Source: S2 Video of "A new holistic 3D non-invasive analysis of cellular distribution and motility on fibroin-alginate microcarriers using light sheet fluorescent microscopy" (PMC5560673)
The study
The authors seed human bone-marrow mesenchymal stem/stromal cells (MSCs) onto spherical alginate microcarriers coated with silk fibroin, image them live by light sheet fluorescence microscopy, and follow single cells with their own software, F-Tracker3D.

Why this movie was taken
It is the time-lapse of a loaded microcarrier 1 day after seeding, used for the motility analysis; a companion movie shows day 3. Live cells are stained with Calcein-AM (green); the carrier itself is not stained. One panel. Stacks of 200-500 planes, 2 µm apart, were taken every 30 min for 10 h (21 stacks); each frame is probably a maximum intensity projection. A clock (hr:min) is printed at the start. No scale bar; carriers average about 400 µm across. The last frame has no clock and carries coloured lines with crosses, probably the computed tracks of four selected cells.

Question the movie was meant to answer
What shape do the cells have on the carrier at this stage, and do they move, how far and along what kind of path?

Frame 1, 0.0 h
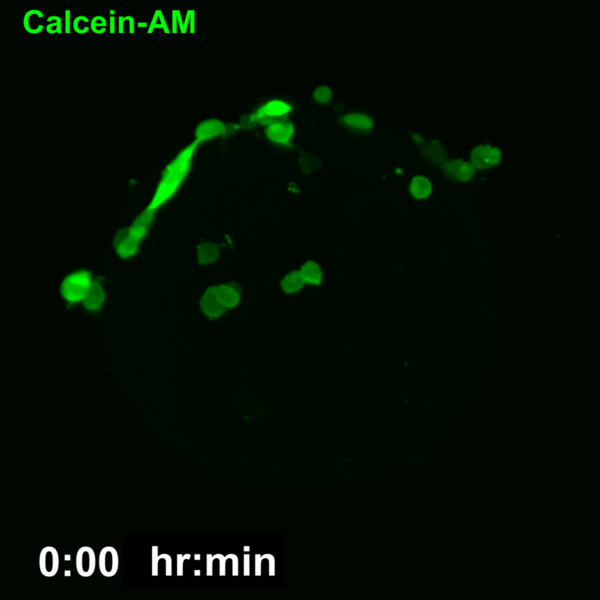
Human bone-marrow MSCs are at an early stage of colonising a spherical carrier. Its alginate core offers cells almost no adhesion sites, so attachment depends on the silk fibroin coat, probably helped by adsorbed serum proteins that integrins can bind. On permissive surfaces, MSCs typically settle as spheres, then flatten, build actin-rich protrusions, polarise into spindles and crawl. Calcein-AM becomes fluorescent only after esterases cleave it inside a cell, and an intact membrane retains the product, so the labelled bodies are living cells. The time-lapse will test whether these cells change shape or migrate over 10 h.

One day after seeding, most cells are still round or oval, single or in small contacting groups, so spreading is limited. The clear exception is a long spindle on the carrier's flank, its tapered ends reaching rounded neighbours; it has evidently polarised and may be pulling between adhesions. A few cells near it have short points or tapers, perhaps beginning to spread. The labelled cells occupy mainly one half of the carrier, leaving much of the other half bare, which suggests uneven seeding, although dimming of cells deep in the sample could contribute. Tiny specks are probably cell fragments. A single time point cannot show motility.

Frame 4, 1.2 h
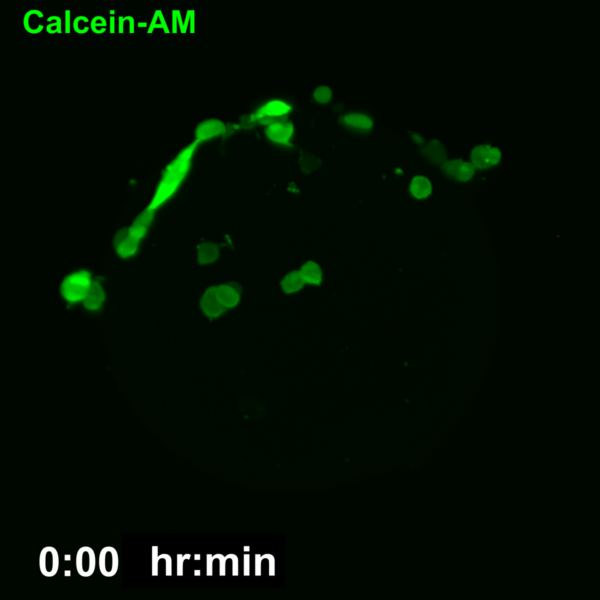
The cells have not had time to do anything here: the printed clock still reads 0:00 and every cell keeps the same outline, position and brightness, so this is the first stack held on screen rather than 1.2 h of quiescence. Their stillness says nothing yet about adhesion or motility.

During the hold, the authors number four positions, presumably the cells to be tracked. They lie beside the angular contacting pair on the carrier's face (1), between the far-flank cluster and the round cell below it (2), the bright rounded pair at the rim (3) and the dim cell beside a thin rod-like fragment or process (4). Label 2 could mean either the round cell or one in the cluster. None lies beside the long spindle, so the tracks will probably test cells that have spread little. Such cells could crawl by small protrusions or blebs, stay anchored by the fibroin coat and their neighbours, or be carried passively if the carrier turns; a shared displacement would point to the last.

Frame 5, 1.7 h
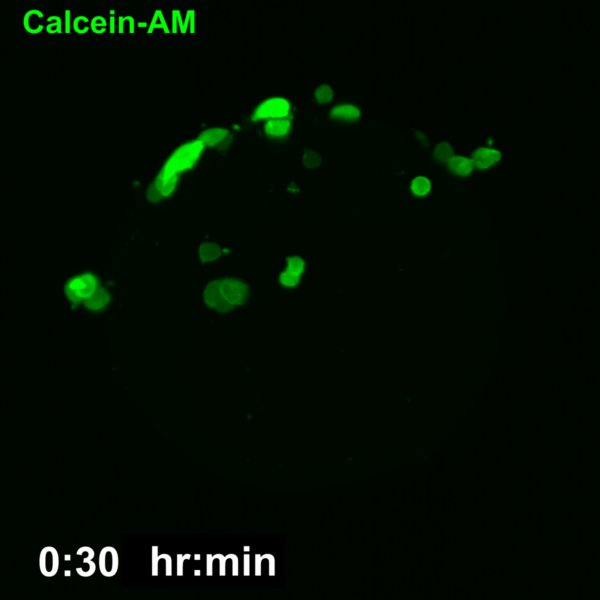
The MSCs are clearly active, and the strongest event is contraction of the spindle chain on the flank. By 0:30 on the clock, the long cell is shorter and thicker, and the rounded cells at its lower end now lie against it, while the neighbour at its upper end has hardly moved. Taking the carrier as 400 µm wide, those cells travelled roughly 60 µm. That one-sided shortening supports the earlier suggestion of tension: the lower adhesions probably let go and actomyosin drew that end in, although the cells could also have crawled there; 30 min sampling cannot separate these.

Elsewhere, the angular pair on the face pivots while staying in contact, the faint links between the upper clusters disappear, and a tapered cell there loses its tail. The round cell below the far-flank cluster and the specks barely shift, so carrier rotation cannot explain the movements. Attachment is evidently still being remodelled, with no general flattening.

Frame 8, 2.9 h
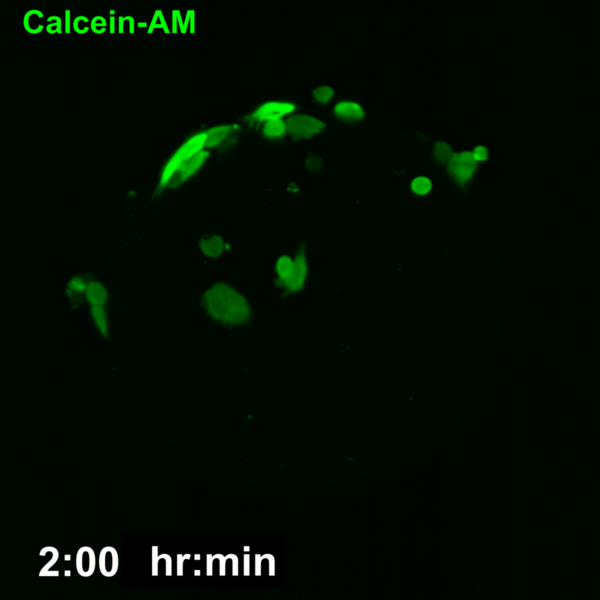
The MSCs are now switching from rearranging attachments to spreading and polarising, so the lack of flattening at 0:30 was only a brief state. In the flank chain, the bright cell re-extends a fine taper down the carrier, and a rounded neighbour elongates alongside it. Over the same 90 min, one cell of the face pair (1) sends out a pointed process while its partner stays round, and a cell emerges beside the upper cluster as a broad, pointed body. Probably, Rac-driven actin protrusion is gaining new integrin adhesions on fibroin. The large overlapping pair becomes one ragged-edged oval; overlap in projection could mimic this, so fusion is not shown.

At the rim (3), the brightest cell dims abruptly by 1:00 and turns speckled, suggesting membrane leakage and perhaps death, while a tapered cell extends beside it. The far-flank cluster (2) bunches up, and by 2:00 a short taper points from it down the carrier. The round cell below that cluster stays round and nearly stationary, so spreading is asynchronous, and much of the motility so far is shape change rather than net travel.

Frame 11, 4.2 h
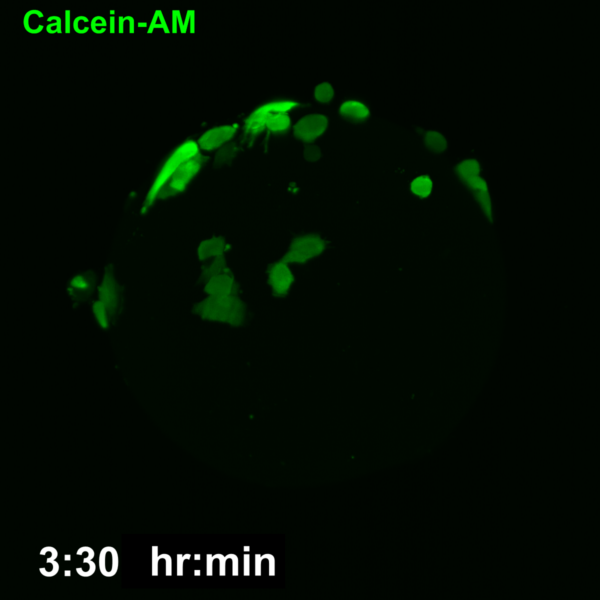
Spreading is now turning into short-range crawling, so the earlier emphasis on shape change needs adjusting. In the far-flank cluster (2), one cell pushes a long taper about 40 µm down the carrier between 2:00 and 3:30, and the group begins to shift that way. In the flank chain, the bright spindle advances its taper too, and by 3:30 its blunt upper end has pulled away from its neighbour. Both of its ends shift by roughly 15-20 µm, as expected when new adhesions hold the front while myosin draws in the rear. The face pair (1) first overlaps, then moves apart until only a narrow neck joins the cells.

The ragged oval resolves into a compact cell above a broad, fan-edged one, which supports overlap rather than fusion. From 2:30, a faint process reaches toward the rounded cell above, which becomes angular as the two meet. Fine threads lengthen under the upper cluster; they could be filopodia or retraction fibres.

At the rim (3), the rounded cell flattens against the carrier, while the speckled neighbour stays put, consistent with dying. The round cell below the far-flank cluster barely moves and only slightly loses its roundness.

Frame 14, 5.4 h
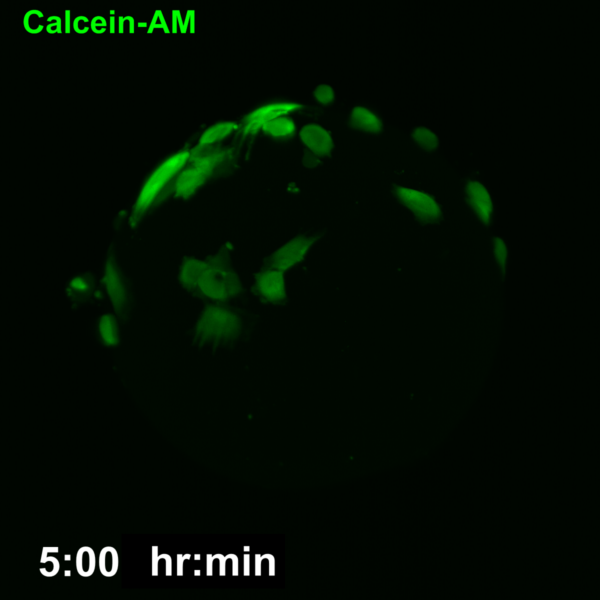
The round cell below the far-flank cluster finally commits to spreading, so its roundness was a delay rather than a fixed state. It puts out small points by 4:00, elongates by 4:30 and is a tapered spindle by 5:00, with its centre shifted a little under 20 µm. Its dimming accompanies this and probably reflects calcein in a thinner cell. Actin protrusion has presumably won adhesions that cortical tension can no longer round up.

Contacting cells are also parting. The tapered pair on the far flank becomes two separate cells, the leading one advancing its tip roughly 50 µm down the carrier, while the rim cells (3) draw apart. On the face, the fan-shaped cell pulls away from its compact neighbour, its ribbed margin facing bare carrier. Contact inhibition of locomotion could drive this, but it is not universal: the compact cell and the one above press closer together, and the spindle-shaped cell of pair 1 keeps touching its now angular partner. The specks stay put, so carrier rotation cannot account for these diverging paths.

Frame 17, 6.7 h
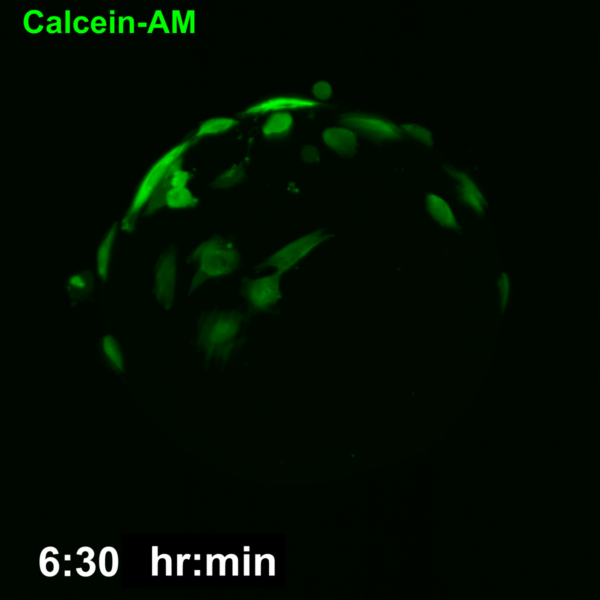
Crawling by extension and rear release is now visible in a single MSC. A tapered far-flank cell lengthens by 6:00 to about 65 µm, then its rear snaps forward roughly 35 µm by 6:30 while its front gains only about 10 µm. Probably new integrin adhesions hold the front until myosin tension breaks the rear ones; fibroblasts elsewhere also move discontinuously, with abrupt retraction of a narrow trailing edge (PMC10881163). Its neighbour lower on the rim advances about 35 µm, mostly before 6:00, then pauses, so travel is intermittent.

Cells keep dispersing: one leaves the face cluster as a spindle, the live rim cells (3) slide in opposite directions, and a dim cell emerges beside the flank chain. The threads under the upper cell shrink into thin, beaded remnants as it flattens along the carrier, favouring retraction fibres over filopodia.

Separation is not universal. Pair 1 remains joined by a neck as one cell elongates and the other flattens, and another far-flank cell becomes a spindle that reaches its neighbour. A compact cell in the flank chain turns bright and lobed, perhaps contracting or overlapping another cell.

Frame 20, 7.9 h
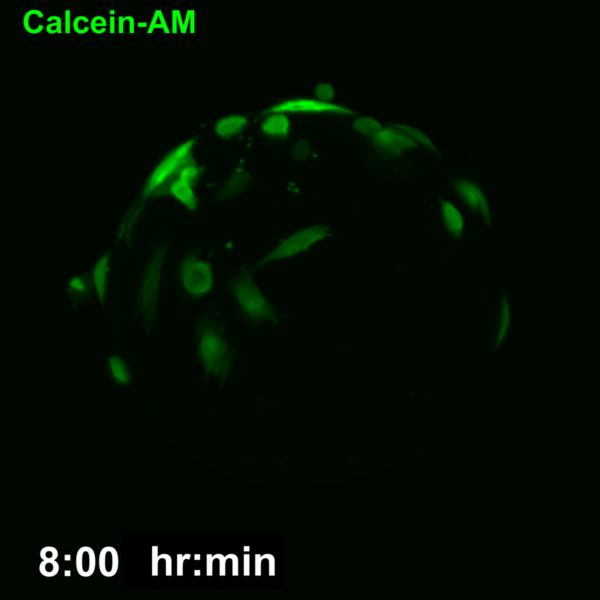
Cell-cell links are giving way, and the freed MSCs keep moving, several toward bare carrier. Pair 1 breaks its neck by 7:00. The spindle keeps a thin tail, while its partner elongates and spreads a ragged margin on the side away from it; by 8:00 their near ends almost meet again. Tension from opposed fronts probably broke the contact.

Spreading is reversible: the compact face cell loses its points and about a third of its projected area between 7:00 and 8:00, becoming round apart from a faint fringe, and its centre shifts about 25 µm over the interval. A speck beside it stays put, so the cell itself moved. Weakened adhesion with cortical contraction could explain this; mitotic rounding is possible, but no division is seen.

In the flank chain, the spindle loses its upper link and shortens, leaving fine threads below, likely retraction fibres. The low far-flank cell resumes crawling, its front gaining about 35 µm and its rear 20-25 µm. Direction can also flip: the upper rim cell, which had been moving up the carrier, slides back toward the speckled cell, which remains fixed. Upper far-flank cells overlap and separate, so their individual paths are uncertain.

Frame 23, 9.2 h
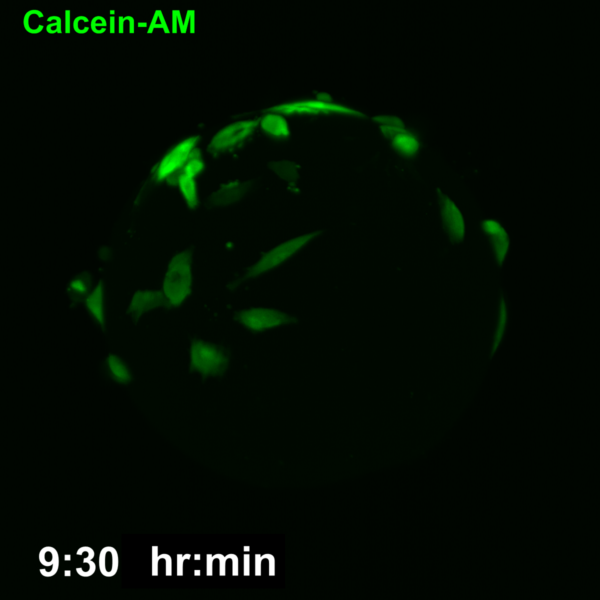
The MSCs are turning, contracting and re-spreading, so detachment of one side now changes a cell's direction or shape. Pair 1's ragged cell sends a narrow process away from its partner at 8:30 and holds it through 9:00; by 9:30 its fringed rear has let go and the body has swung into a new spindle, about 25 µm on, leaving specks behind. Probably adhesions at the new front anchored the pull. The partner's tail meanwhile extends into the vacated space as its old front narrows, perhaps reversing polarity.

A broadly spread cell on the upper far flank pulls in to a bright, compact body by 9:30 and leaves faint threads radiating from its former margin. Total signal there hardly changes, so the brightening means a thicker cell, probably contracted by myosin from failing adhesions. At the crown, a cell that had stood out as a sphere since the start sinks toward the surface, perhaps flattening at last.

The rounded face cell regains a point by 8:30 and is elongated by 9:00 without dividing, which favours temporary adhesion loss over mitotic rounding. Its dim neighbour shortens abruptly, then sprouts corners and turns to touch it, so contact does not always repel. An outer far-flank cell travels roughly 50 µm while the one beside it mainly lengthens.

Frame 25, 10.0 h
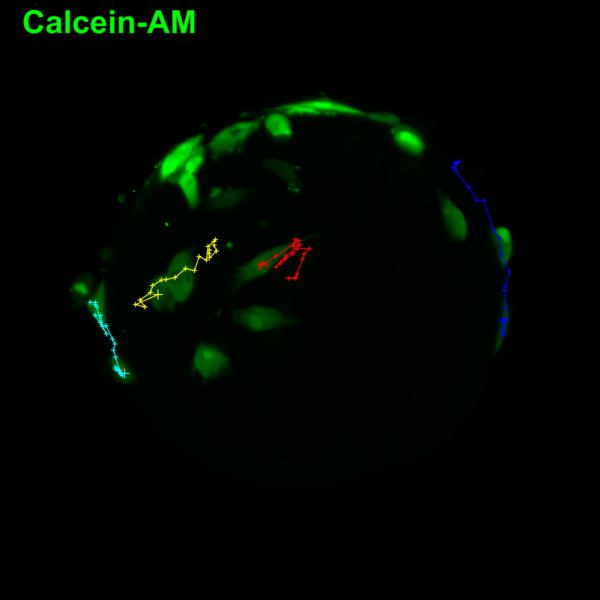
The MSCs finish day 1 still dynamic: the dim face cell withdraws its outer corners and tucks, rounder and broader, against its neighbour, so contact can draw cells back together. Pair 1's spindle thickens at its former tail and advances about 15 µm that way while the opposite tip stays thin, supporting polarity reversal, probably by relocating actin protrusion. The round cell at the crown no longer stands out from the surface, having flattened or slipped behind its bright neighbour; it did not visibly leak its dye first.

The overlaid tracks, probably F-Tracker3D output, quantify four behaviours on an assumed 400 µm carrier. The far-flank cell (2) starts within the cluster, barely moves until about 2:00, takes long steps down the carrier until about 7:30 at close to 30 µm/h, then stalls, ending about 160 µm away in projection. The rim cell (3) ends about 80 µm away and the dim face cell (4) about 65-70 µm, the latter after doubling back. The track over pair 1's spindle folds repeatedly, leaving a net shift of only some 30 µm. Differing paths rule out carrier rotation as the main cause. Speed and persistence thus vary, probably with adhesion turnover and contacts.

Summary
Human MSCs colonise the carrier by gripping its fibroin coat, presumably through integrins, then polarising, crawling and releasing their rears. At 0:00, one day after seeding, most live cells are round or oval, in small groups on one half; a long flank spindle is the main exception. By 0:30 its chain contracts towards the upper end, showing that attachments are still being remodelled. From 1:00 to 3:30 several cells extend points and begin short-range crawling, and one starts to leave the far-flank cluster. By 5:00 a far-flank cell that had stayed round becomes a spindle, and paired cells separate. Around 6:00-6:30 it lengthens, then its rear snaps forward about 35 µm, a step probably driven by myosin. Pair 1 breaks its link by 7:00, and a face cell rounds by 8:00 but re-spreads by 9:00. Between 8:00 and 10:00 another spread cell contracts to a bright, compact body. By 10 h spindle or flattened shapes are common and cells have reached some bare surface, though most of the other half remains empty. One speckled rim cell stayed put throughout and was probably dying.

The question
The movie answers this partly. Shape is clear: mostly round cells at 0:00, a mixture at 5:00, and many spindles or flattened cells by 8:00-10:00, with some still rounded or rounding again. Movement is also clear, because cells take different paths while specks and a few cells stay put, so carrier rotation cannot be the main cause. The final tracks suggest net projected shifts of about 160 µm on the far flank, 80 µm at the rim, 65-70 µm for the dim face cell and 30 µm for pair 1's spindle. Paths range from fairly directed to repeatedly reversing; the far-flank cell waits about 2 h, runs at close to 30 µm/h until about 7:30, then stalls. Distances assume a 400 µm carrier and miss depth; crossings leave some identities uncertain. Fibroin's specific role is untested.

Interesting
1. Several cells leave groups for barer carrier between 2:00 and 9:30. This could be contact inhibition of locomotion or crowding, but other contacting cells draw together, and gravity or uneven coating could contribute. The clusters themselves may come from seeding, since a shaker protocol also left MSCs clustered on fibroin-coated carriers elsewhere (PMC6321597). Moderate confidence in the pattern, low in the cause. Test with seeding density, changed carrier orientation, labelled fibroin and collision analysis in 3D.

2. Cells remain round a day after seeding, then spread at different times, and some contract again, one re-spreading without dividing. Adhesion may be near the threshold for resisting cortical tension; stress from handling or imaging is a serious alternative, because in the companion day 3 movie many initially spread cells become compact and speckled over the same 10 h, and blue light can alter motility in other cells (PMC8718804). Moderate confidence. Test by filming from seeding at several light doses, varying fibroin density, and imaging paxillin and actin with or without myosin inhibition.

3. Moving and contracting cells leave threads that shrink, some into beads, probably retraction fibres. The beads could be migrasomes, which form on such fibres in migrating cells (PMC9786993), or simple fragments. Fair confidence in fibres, low in migrasomes. Test with a membrane dye, tetraspanin-4 reporter and high-resolution imaging.

